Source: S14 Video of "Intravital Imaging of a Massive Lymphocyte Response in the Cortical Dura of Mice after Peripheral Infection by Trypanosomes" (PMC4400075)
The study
The authors infect mice in the periphery with Trypanosoma brucei brucei, the parasite group behind sleeping sickness. They image through the thinned, unopened skull of anaesthetised mice to study the numbers, positions and movements of trypanosomes and immune cells in the cortical meninges (the tissue layers between skull and brain).

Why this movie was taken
It is part of the work on blood vessels and trypanosomes in the meninges. Exceptionally, this is a CD-1 mouse infected with the Lister 427 strain, 3 days after infection; most of the paper uses C57BL/6 mice and strain GVR35. Trypanosomes express mCherry (red). Blood plasma is labelled by intravenous 70 kDa dextran-fluorescein (green to yellow-green). Blood cells exclude the plasma marker and so look dark. Excitation was at 1050 nm. Single panel, frame width 50 µm. The frame interval is not stated, and there is no printed clock.

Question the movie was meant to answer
How are the plasma marker and the trypanosomes distributed inside and outside the vessel, and does either distribution change over time?

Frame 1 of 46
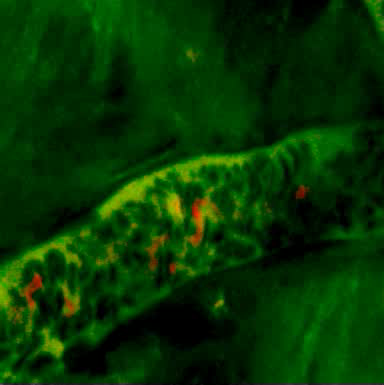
A blood vessel about 15 µm wide is carrying trypanosome-laden blood through the meninges. Its endothelium normally holds back most large molecules such as 70 kDa dextran, although in other work dural vessels are described as relatively leaky (PMC5595162) and, unlike pial ones, fenestrated (PMC4360706). *T. brucei* lives free in plasma and swims by its flagellum, so the experiment asks whether plasma and parasites stay within this wall or cross it, and whether that changes over time.

At this moment the vessel is crowded with blood cells, outlined as dark, often narrow or stacked profiles by thin seams of dextran-filled plasma. Plasma is thickest along one wall, probably a cell-poor layer beside the endothelium. The cells' resolvable outlines suggest slow or stalled flow, but one frame cannot establish that. Several mCherry-positive trypanosomes lie between the blood cells, some elongated and bent; all the clear ones are inside the lumen.

The surrounding tissue gives a weaker, diffuse and streaky signal. This could be leaked dextran, but at 1050 nm collagen's second-harmonic light could also enter this channel, so it does not prove leakage. Two small mixed-signal spots outside the wall could be dextran-laden phagocytes, autofluorescence or parasite material; none is identifiable as a trypanosome.

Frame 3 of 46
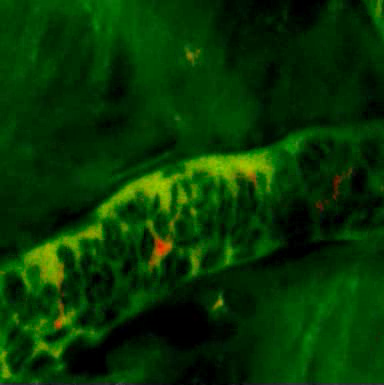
Blood is still flowing through this vessel, so the stalled flow I left open in the first note can be dropped. The dark blood cells and the trypanosomes between them take up a new arrangement in every frame, and none can be followed with confidence. The direction of flow therefore can't be read, nor can swimming be separated from being carried along.

The parasites stay in the plasma gaps: one now looks wedged where several blood cells meet, and thin mCherry-positive forms lie farther along. *T. brucei* is slender and flexible, so it probably bends to fit these spaces, though motion during scanning may also distort shapes. The plasma-rich layer persists along the same wall while its inner edge is re-indented by different cells, as expected of a cell-poor margin in moving blood.

Outside, the diffuse tissue signal is unchanged and no parasite is seen crossing the wall. The two mixed-signal spots stay put while the blood moves, which argues against freely swimming trypanosomes and fits resident cells or deposits better.

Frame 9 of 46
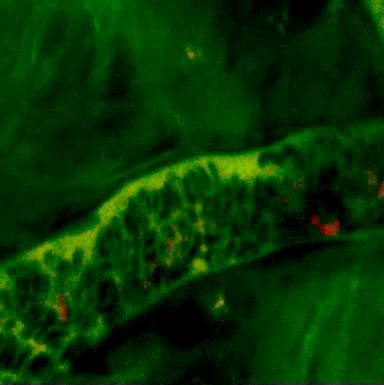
Blood keeps streaming through the vessel, carrying trypanosomes past without any visibly lodging: the parasite that looked wedged among blood cells is gone, and others now occupy different gaps. A bent one lies near the opposite wall from the plasma-rich layer, still inside the lumen. The mCherry-positive pieces are only a few micrometres long, whereas bloodstream *T. brucei* is known to be about 20 µm or more, so the optical section probably catches just part of each body.

The plasma layer briefly swelled into a deep pocket around passing cells, then thinned again, so its thickness follows local cell packing. Its persistence on one side needs more than the ordinary cell-poor margin I invoked, which should line both walls; cell-poor blood joining from an upstream branch is one possibility.

Dextran shows no progressive gain in the tissue, no parasite visibly crosses the wall, and both outside spots remain fixed. Over this short interval, there is no sign of new leakage.

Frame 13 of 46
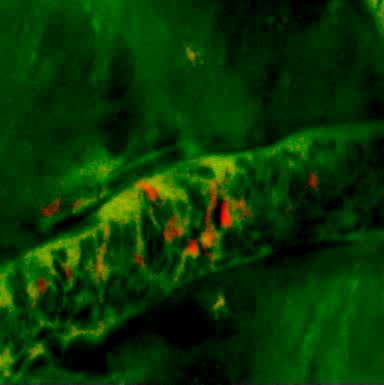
Plasma and trypanosomes now appear together outside the vessel, so the picture of contained blood no longer holds. A diffuse dextran patch covering about 20 µm², at least one clear mCherry-positive body and a smaller mixed streak lie along the outer side of the plasma-rich wall, separated from the lumen by a dark band. A small dextran spot had appeared on the outer face of the bulge two frames earlier, as the only forerunner.

Their joint arrival within one frame suggests bulk escape through a local opening large enough for parasites, probably into a perivascular space, rather than slow dextran seepage or parasites crossing one by one. The opening itself is not visible and may lie above or below this plane. A collapsed neighbouring vessel starting to carry blood remains possible, although none was outlined here before. The tissue just beyond the patch begins to change texture in the same frame, while tissue across the vessel keeps its pattern, so a depth shift of the whole field is unlikely.

Inside, more trypanosomes now pass between the blood cells, one of them touching the plasma layer at the wall near this site. Blood keeps rearranging, so flow has not stopped.

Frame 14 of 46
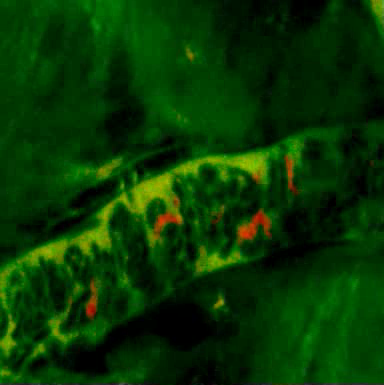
The trypanosome outside the wall has gone within one frame, while about half of the bright dextran area remains, gathered into a compact streak. Its rapid loss could mean it was carried off with fluid along a perivascular space, or left this plane. Without a known frame interval, the speed of dextran loss cannot separate spilled plasma spreading away from blood passing through a small neighbouring vessel, so bulk escape remains a reasonable reading.

Two short dextran-filled prongs now project from the plasma layer toward the dark band, at the place where the small outer spot preceded the episode. Plasma entering gaps in the wall at one weak point would explain both; the mouth of a tiny branch is the alternative. Neither prong is seen connecting to the outside streak, and scan-time motion could mimic them. The tissue beyond the bulge goes on changing, with the dark band widening beside it, which favours a local mechanical disturbance.

Inside, blood cells and trypanosomes have rearranged again, with one parasite arched between rounded blood cells, probably bent to the shape of the plasma gap. A plasma pocket now also lines part of the opposite wall, so the cell-poor margin is not strictly one-sided.

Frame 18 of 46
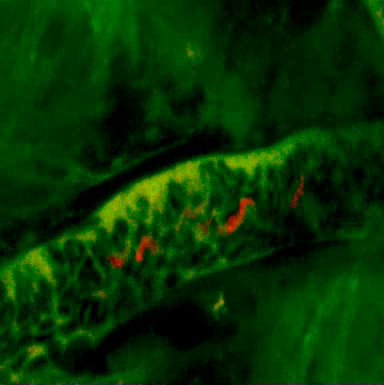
The blood is again confined to the lumen in this plane, but the tissue beside the plasma-rich wall has been left altered. The dextran streak outside shrinks to faint traces and then disappears, the two prongs fade with it, and no trypanosome is visible outside. The dark band along the bulge has widened to about 2.5 µm, dark gaps have opened in the tissue beyond it, and the signal next to the wall has dropped to less than half its level before the episode. Tissue across the vessel is unchanged, so the plane has probably not shifted; tissue here has moved, separated or been compressed. Escaped blood pushing into a perivascular space could do this. In brain, blood from a ruptured arteriole forms a dark, dye-excluding core that compresses surrounding tissue while the vessel keeps flowing (PMC3197572). Whether any dark gap here holds blood cells cannot be told.

Inside, flow continues and trypanosomes keep turning over. A hazy cluster of mixed parasite and plasma signal gives way to several separate, bent bodies in the gaps between blood cells, probably different individuals passing through. The cell-poor plasma layer stays thick along the bulging wall, while the opposite pocket thins to a narrow seam, which again ties its depth to local cell packing.

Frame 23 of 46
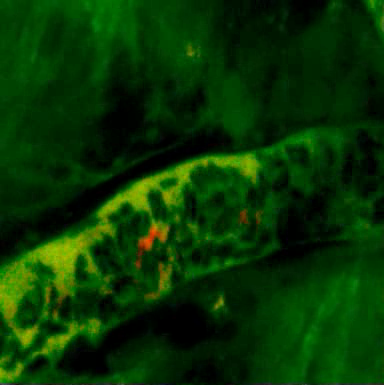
Blood keeps flowing past with its trypanosomes, and all of them stay inside the lumen in this plane. Toward one end of the vessel, the cell-poor plasma layer deepens over the last two frames into a broad, dextran-filled region around fewer blood cells. The wall does not visibly bulge with it, so a stretch of blood with locally fewer cells is probably passing, rather than the vessel dilating. A plasma pocket by the opposite wall earlier in the interval was gone by the next frame, so this one may be brief too.

Trypanosomes are not confined to the gaps between blood cells: one briefly lay within the plasma layer beside the endothelium. That brings it close to the wall, but nothing shows it attaching or crossing. Others, now thin and broken-looking, have replaced those seen before.

Outside, the altered tissue texture persists and dextran does not build up. No escaped parasite or plasma streak reappears, so the earlier outside signal was a transient episode rather than the start of sustained leakage.

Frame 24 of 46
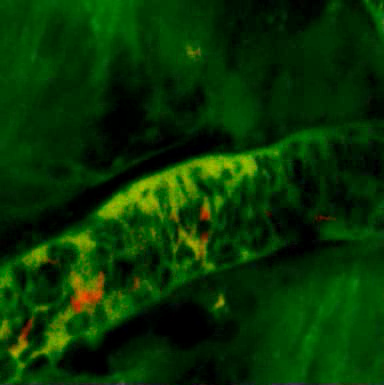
The blood flow has replaced the cell-poor stretch within one frame, supporting the idea that it was a passing variation in cell packing rather than dilation. Blood cells, including a rounded profile about 7 µm across, now fill most of that end and press close to the wall, splitting the deep plasma layer into separate pockets. That profile could be a red cell seen face-on or a small leukocyte; dye exclusion alone cannot tell. At the bulge the plasma layer persists, with narrow cells packed side by side beneath it, so this site still favours a cell-poor margin.

Trypanosomes turn over with the blood. A broad, forked mCherry-positive mass now occupies a plasma gap among the cells, probably one folded parasite or several overlapping, while a slender one lies nearer the vessel's end. None can be matched to earlier individuals.

Outside, dextran and the two fixed spots are essentially unchanged, and no parasite appears there, so the wall shows no renewed leakage in this plane.

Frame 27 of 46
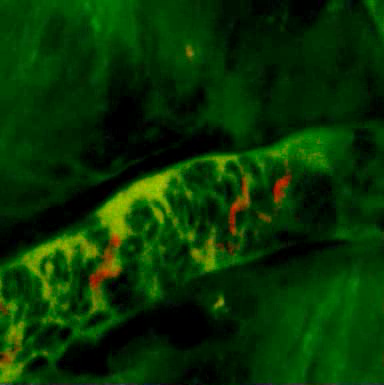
Blood still streams through the vessel, and its trypanosomes come in uneven groups: several mid-vessel bodies give way to a nearly parasite-free stretch with one bright, compact form, then at least three separate bodies. The load therefore varies from moment to moment without showing any net gain or loss.

Two parasites now show sinuous lengths of roughly 8–10 µm, more than the short pieces seen earlier, probably because more of each body lies in the optical section. One follows a plasma channel running inward from the wall layer, as expected of a flexible cell squeezed between blood cells. Both lie across the vessel, but neighbouring blood cells are stretched similarly, so motion during scanning may set this orientation rather than swimming.

A cell-poor plasma pocket has reappeared at one end, while the bulge keeps its layer. Beside the vessel, neither marker builds up. Mixed signal appeared briefly at the far edge of the field, possibly in another vessel, and is now gone.

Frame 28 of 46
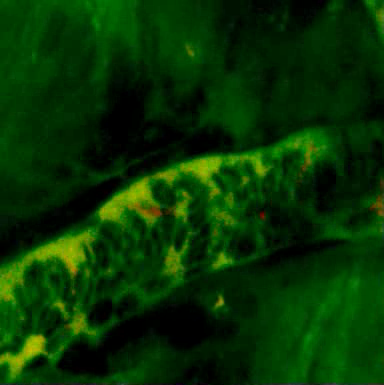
Flowing blood has swept away the two long trypanosomes and the compact one, leaving this plane with fewer, fainter parasite signals, so the load again fluctuates without a clear trend so far. One slender parasite about 6 µm long now lies where the bulge's plasma layer meets the blood cells, passing beneath a rounded cell, with a faint continuation beyond it. It lies more along the vessel than the earlier pair, so scan motion does not impose one orientation on every body; the shape of the plasma gap probably matters too.

Cell-poor plasma now runs farther along the same wall, while separate pockets have formed by the opposite wall, consistent with local changes in cell packing. Mixed signal in line with the vessel's dim end is probably still luminal, where the vessel leaves the plane.

Outside the bulge, a thin, faint bridge of signal now crosses the dark band, which was unbroken one frame earlier. It lies where the plasma prongs stood during the escape episode, so that site may be reconnecting with the tissue, through a little plasma or a strand of tissue touching the wall again. No parasite lies outside beside the wall and dextran does not spread.

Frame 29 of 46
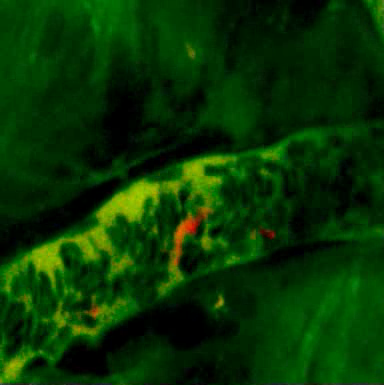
Flowing blood has brought a new set of trypanosomes into this plane, again turning the population over within one frame. The most complete is a strongly mCherry-positive body about 9 µm long, which curves around a rounded, dye-excluding blood cell from mid-lumen toward the wall opposite the bulge. Its shape follows the plasma gap, supporting the idea that these flexible cells bend to fit between blood cells. Its thicker middle could be the broader part of the cell body or an overlapping second parasite. A compact form and a small branched one also lie inside that wall; neither can be matched to earlier individuals.

Fingerlike blood cells now indent the plasma layer deeply, and near the bulge one or more seem to press almost to the endothelium, breaking it into pockets. The layer is thus repeatedly reshaped, not fixed. The mixed signal at the vessel's dim end has gone, as expected of passing luminal contents.

Outside, the faint bridge across the dark band is still in place and slightly stronger, so it is not a one-frame flicker like the passing luminal contents. The two fixed spots are unchanged, dextran has not spread, and no parasite lies beside the wall.

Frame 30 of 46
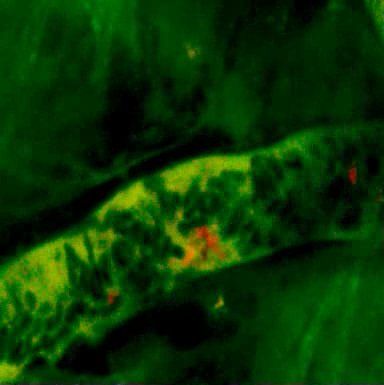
Flowing blood has again replaced its trypanosomes within one frame, and the long curved one is gone. A broad plasma pocket, about 9 µm along the vessel, has opened against the wall opposite the bulge. It holds a branched mCherry-positive cluster, probably several parasites or one folded body caught in section. Much of the cluster carries mixed signal, most simply parasites overlapping plasma in the optical section. *T. brucei* is known to take up fluid through its flagellar pocket, but overlap hides whether any dextran is inside them. Short parasite profiles also appear at both ends of the vessel, including its dim end, which therefore still carries luminal blood.

Plasma has deepened again at one end, while blood cells still interrupt the bulge's layer at nearly the same place. That may be chance packing or a cell lingering at the wall.

The cluster lies close to the endothelium but stays inside it; outside, dextran and the two fixed spots are essentially unchanged.

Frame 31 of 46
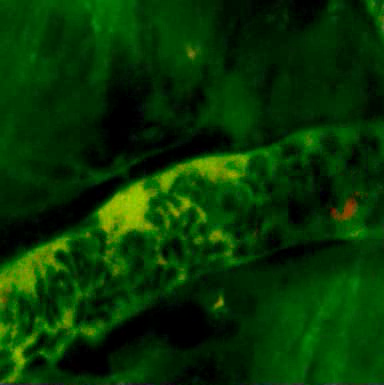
Flowing blood has carried off the branched parasite cluster and closed the plasma pocket around it; tightly packed blood cells now fill that stretch with only thin dextran seams between them. So the cluster was passing through rather than lodged against the endothelium. The clearest trypanosome is now a hooked body, about 4 µm across, in the vessel's dim end. It shows little mixed signal, in keeping with the weak dextran around it, so overlap with plasma remains the simplest reading of the mixed signal in the earlier cluster.

Plasma has deepened at the bulge into a pocket about 6 µm deep, while the layer toward the brighter end has thinned. A small dye-excluding profile still interrupts the layer at nearly the same place beside the bulge. Its persistence while neighbouring cells turn over makes chance packing less likely; a blood cell slowed at the wall or a protruding endothelial nucleus is possible.

Outside, the faint bridge across the dark band persists without growing. The two fixed spots and tissue dextran are essentially unchanged, with no sign of further leakage.

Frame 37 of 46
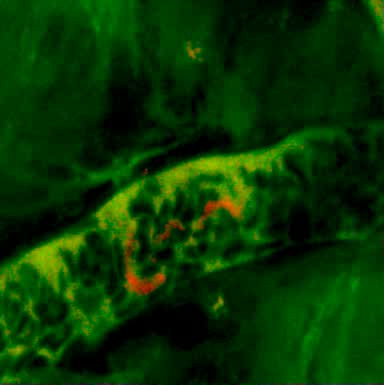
Flowing blood became unusually poor in trypanosomes over the intervening frames, with about one fifth of the parasite area of the eight frames before, and has now brought the most complete body so far into this plane. This strongly mCherry-positive parasite traces about 15 µm, running inward from the bulge's plasma layer and hooking around blood cells near the opposite wall. That approaches known *T. brucei* length, about 24 µm with the flagellum (PMC12136433), supporting the idea that the fragments were partial sections, though two overlapping parasites or scan-time stretching remain possible. Two more sinuous bodies, or parts of one, thread between nearby blood cells.

The gap in the bulge's plasma layer largely filled and then reopened, so a fixed endothelial nucleus is less likely than I suggested; recurrent cell packing fits better.

Outside the bulge, the streak beyond the dark band has brightened over several frames and the bridge to the wall has broadened, at the site of the earlier prongs. Collagen would not brighten in this way on its own, so dextran-filled fluid, in a perivascular space or small vessel, is the better reading. A tiny mCherry speck has appeared at the wall's outer edge beside the bridge; it is too small to call an escaping parasite. Dextran does not spread more widely.

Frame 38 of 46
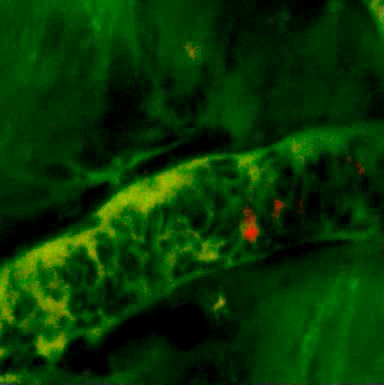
Flowing blood has swept the 15 µm hooked parasite and its sinuous neighbours out of this plane, so even the most extended body was not anchored to the wall or caught among the blood cells. The trypanosomes now present lie toward the dim end: a strongly mCherry-positive body about 4 µm long in mid-lumen, a smaller one beside it and thin pieces farther along. The compact one is probably a parasite crossing the optical section steeply, or folded.

Plasma now bridges the gap beside the bulge, again favouring changing cell packing over a fixed obstruction. Blood cells instead press close to the wall at the bulge's other end, thinning the layer there.

Outside, the tiny mCherry speck has almost vanished, so it gives no support for escape. The streak beyond the dark band keeps its shape and brightness, which fits dextran held in a bounded space better than plasma spreading freely through tissue. Wider tissue signal and the two fixed spots are essentially unchanged.

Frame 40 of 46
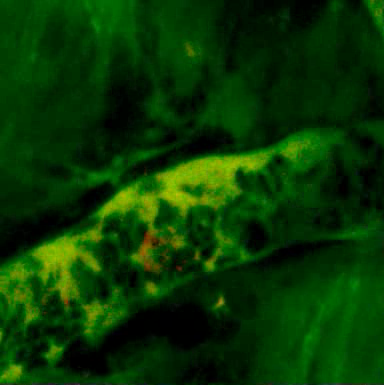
Flowing blood has brought a cell-poor stretch along the bulge. Dextran-filled plasma there now reaches about 6 µm into the lumen and extends toward the dim end, while the wall keeps its contour, so cell packing changed rather than vessel width. One small dye-poor profile, about 3 µm across, stays beside the endothelium over the last two frames while its neighbours turn over. It could be a platelet or the edge of a blood cell slowed at the wall, though two frames cannot exclude chance.

Trypanosomes at both ends of the vessel were replaced by a weaker, speckled cluster in mid-lumen, wrapped around blood cells and overlapping plasma. It is probably one or more parasites only partly in the optical section; the dim end now shows none.

The mCherry speck outside the bulge remains faintly at the same spot. It was absent before the outer streak brightened, so it may be parasite material left at the wall rather than an old deposit, but it shows no swimming. The outer streak brightened for one frame and fell back without spreading, and wider tissue signal is unchanged.

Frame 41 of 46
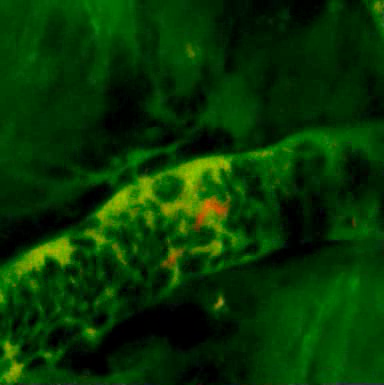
Flowing blood has replaced the speckled parasite cluster with better-defined trypanosomes. A strongly mCherry-positive, arched body about 5–6 µm long lies where the bulge's plasma layer meets the blood cells, and a shorter one sits where plasma seams join deeper in the lumen; only a speck marks the dim end. Their sharper signal probably means more of each body lies in this optical section.

The cell-poor stretch has shrunk back to the bulge. The layer toward the dim end is now a thin seam, and packed blood cells fill the other end. A smooth, round dye-excluding cell about 4 µm across now lies within the remaining plasma, and the small profile I thought might be slowed at the wall is no longer at its site, so passing cells explain it better. The round cell could be a sectioned red cell or small leukocyte.

Outside, the streak holds its brightness and the bridge across the dark band still links it to the wall. Tissue elsewhere keeps its pattern, so this local link is unlikely to come from a shift of the plane. Dextran does not spread beyond it, and the mCherry speck stays in the same place.

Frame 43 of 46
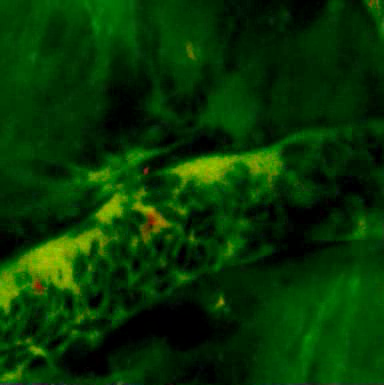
Beside the bulge, dextran-filled fluid has become much more evident outside the vessel. Its bright area has roughly tripled over two frames, to about 24 µm², with a compact dextran-rich patch on the streak and fainter signal filling the band toward the wall. The plasma layer opens here from a narrow break to a gap about 7 µm wide, with dye-excluding profiles inside it and a less distinct wall edge. This is the same site, within about 2 µm, as the prongs of the earlier episode, so one weak point in the wall or one branch mouth is more plausible than chance. Blood cells crowding that point fit either. Tissue elsewhere is steady, but no opening is resolved.

The mCherry speck brightens without moving, so a fixed deposit is less certain; a parasite tip entering the optical section is possible, but crossing is not shown.

Inside, flow has replaced the arched parasite. A branched, partly plasma-overlapped body about 5 µm across lies inward of the gap, and a compact one lies near the deepened plasma layer toward the brighter end. Dextran has not spread through the wider tissue.

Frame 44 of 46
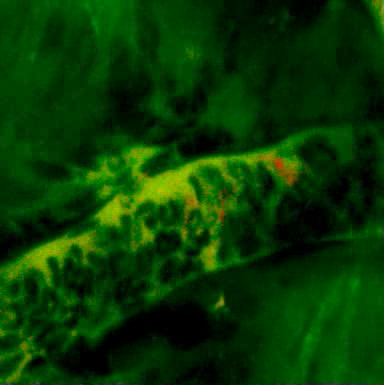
Dextran-filled plasma outside the bulge now forms a much brighter, branching patch, roughly 9 µm by 6 µm, that joins or nearly joins the luminal plasma layer. A bright arm reaches the wall where the dark band used to separate them, at the site of the earlier prongs. Small dye-poor profiles within the patch could be blood cells. Blood entering a perivascular space through a local opening therefore fits better than slow seepage. A side branch filling with blood is the main alternative, though it would not readily explain why the tissue around this point was left altered after the first episode. Tissue across the vessel and along it is unchanged, so projection from another depth is unlikely. One fixed spot is dim, but it also dims at times when nothing happens here. No opening is resolved.

The mCherry speck, now fainter, sits where the arm meets the wall and has not moved, so it still does not show a parasite crossing.

Inside, flowing plasma has closed most of the gap. The branched trypanosome inward of it is gone. A compact body about 4 µm long now lies in the plasma layer toward the dim end, and speckled parasite signal winds between mid-lumen blood cells. Dextran has not spread through the wider tissue.

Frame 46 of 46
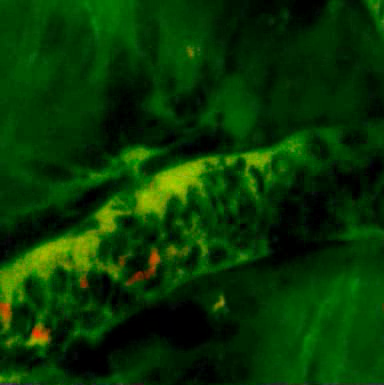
The dextran-filled patch outside the bulge has shrunk by about half, losing its branching part and its dye-poor profiles mainly in the first of these two frames. A compact spot, a tapering streak and a faint arm to the wall remain, still more than before the flare, so dextran-filled fluid stays outside as the movie ends. Partial emptying fits a bounded perivascular space open to the lumen at one point, or a small branch; with no known frame interval, speed cannot decide. The mCherry speck is now barely detectable at the wall, and no parasite is seen crossing.

Inside, flowing blood brings a new set of trypanosomes: a bent body about 6 µm long curves around a dye-excluding blood cell, with compact ones toward the brighter end. The plasma layer deepens there, while blood cells again break it beside the bulge.

Over the movie, both markers stay mainly luminal; dextran rises outside only in local episodes at one site, accompanied once by a clear mCherry-positive body, without wider accumulation. The parasite load in this plane swings widely, but averages about a third as much in the last part of the movie as in the first.

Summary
Flowing blood carries plasma, blood cells and free-living trypanosomes through this meningeal vessel, about 15 µm wide, and the endothelium keeps most of them inside. From frame 1 to 46 (frame interval unknown), dye-excluding blood cells pack the lumen, leaving dextran-filled seams and a thicker plasma layer along one wall. mCherry-positive parasites occupy these spaces, often bent around blood cells (frames 18, 29, 46). They are replaced so quickly that individuals cannot be followed, and swimming cannot be separated from transport. Their number swings widely but falls overall.

One site on the plasma-rich wall behaves differently. A small dextran spot on its outer face (frames 11–12) is followed at frame 13 by dextran and at least one clear parasite body outside. The parasite is gone by frame 14 and the dextran by frame 18, but the tissue there stays altered, with a wider dark band and new dark gaps. A faint bridge to the wall returns at the same site at frame 28, brightens from about frame 34, flares into a branching patch at frame 44 and is about half gone by frame 46. Escape of blood through a local, intermittent opening into a perivascular space fits best; filling of a small side branch remains possible. A depth shift of the whole field is unlikely, because tissue elsewhere keeps its pattern.

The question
The movie answers this partly. Both markers are mainly luminal throughout: dextran in the wall layer and between blood cells, trypanosomes in those plasma spaces (frames 1, 18, 29, 38, 46). Inside, dextran brightness is steady, while the parasite area in this plane averages about 12 µm² per frame in the first third and 4 µm² in the last.

Outside, dextran changes locally: it covers about 20 µm² at frame 13, is gone by frame 18, peaks near 36 µm² at frame 44 and still covers about 19 µm² at frame 46, without wider spread. A clear outside parasite accompanies only the first episode. A tiny mCherry speck at the wall from frame 37 does not move. No opening or crossing is resolved, so escape is favoured but not shown.

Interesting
1. Plasma appears outside repeatedly at one place, within about 2 µm (frames 11–15, 28–46). This could be a weak point in the wall, caused by infection, the vessel itself or laser exposure, or an intermittently perfused branch. I am confident it recurs, but not of its cause. Fast volumetric imaging with labelled endothelium, dextrans of several sizes, lower laser power and uninfected controls would separate these.

2. The tissue beside this site changes abruptly from frame 13 and does not return to its earlier pattern, while tissue across the vessel is unchanged. Escaped blood may have pushed it aside, as after arteriole rupture in brain, where dye-excluding red cells compress tissue and clotting limits the bleed (PMC3197572). I am confident of the change, less of its cause. Labelled red cells and platelets with depth stacks could test this.

3. Parasite load falls although plasma dextran does not. Uneven delivery from upstream is the simplest guess; confidence is moderate, as passing groups make the count noisy. Longer recordings in several vessels would show whether it is a trend.

4. The plasma layer stays thicker along one wall despite constant cell turnover, and it is the wall with the outside episodes. Joining streams or vessel curvature might cause this. Upstream imaging and rapid line scans would test it.

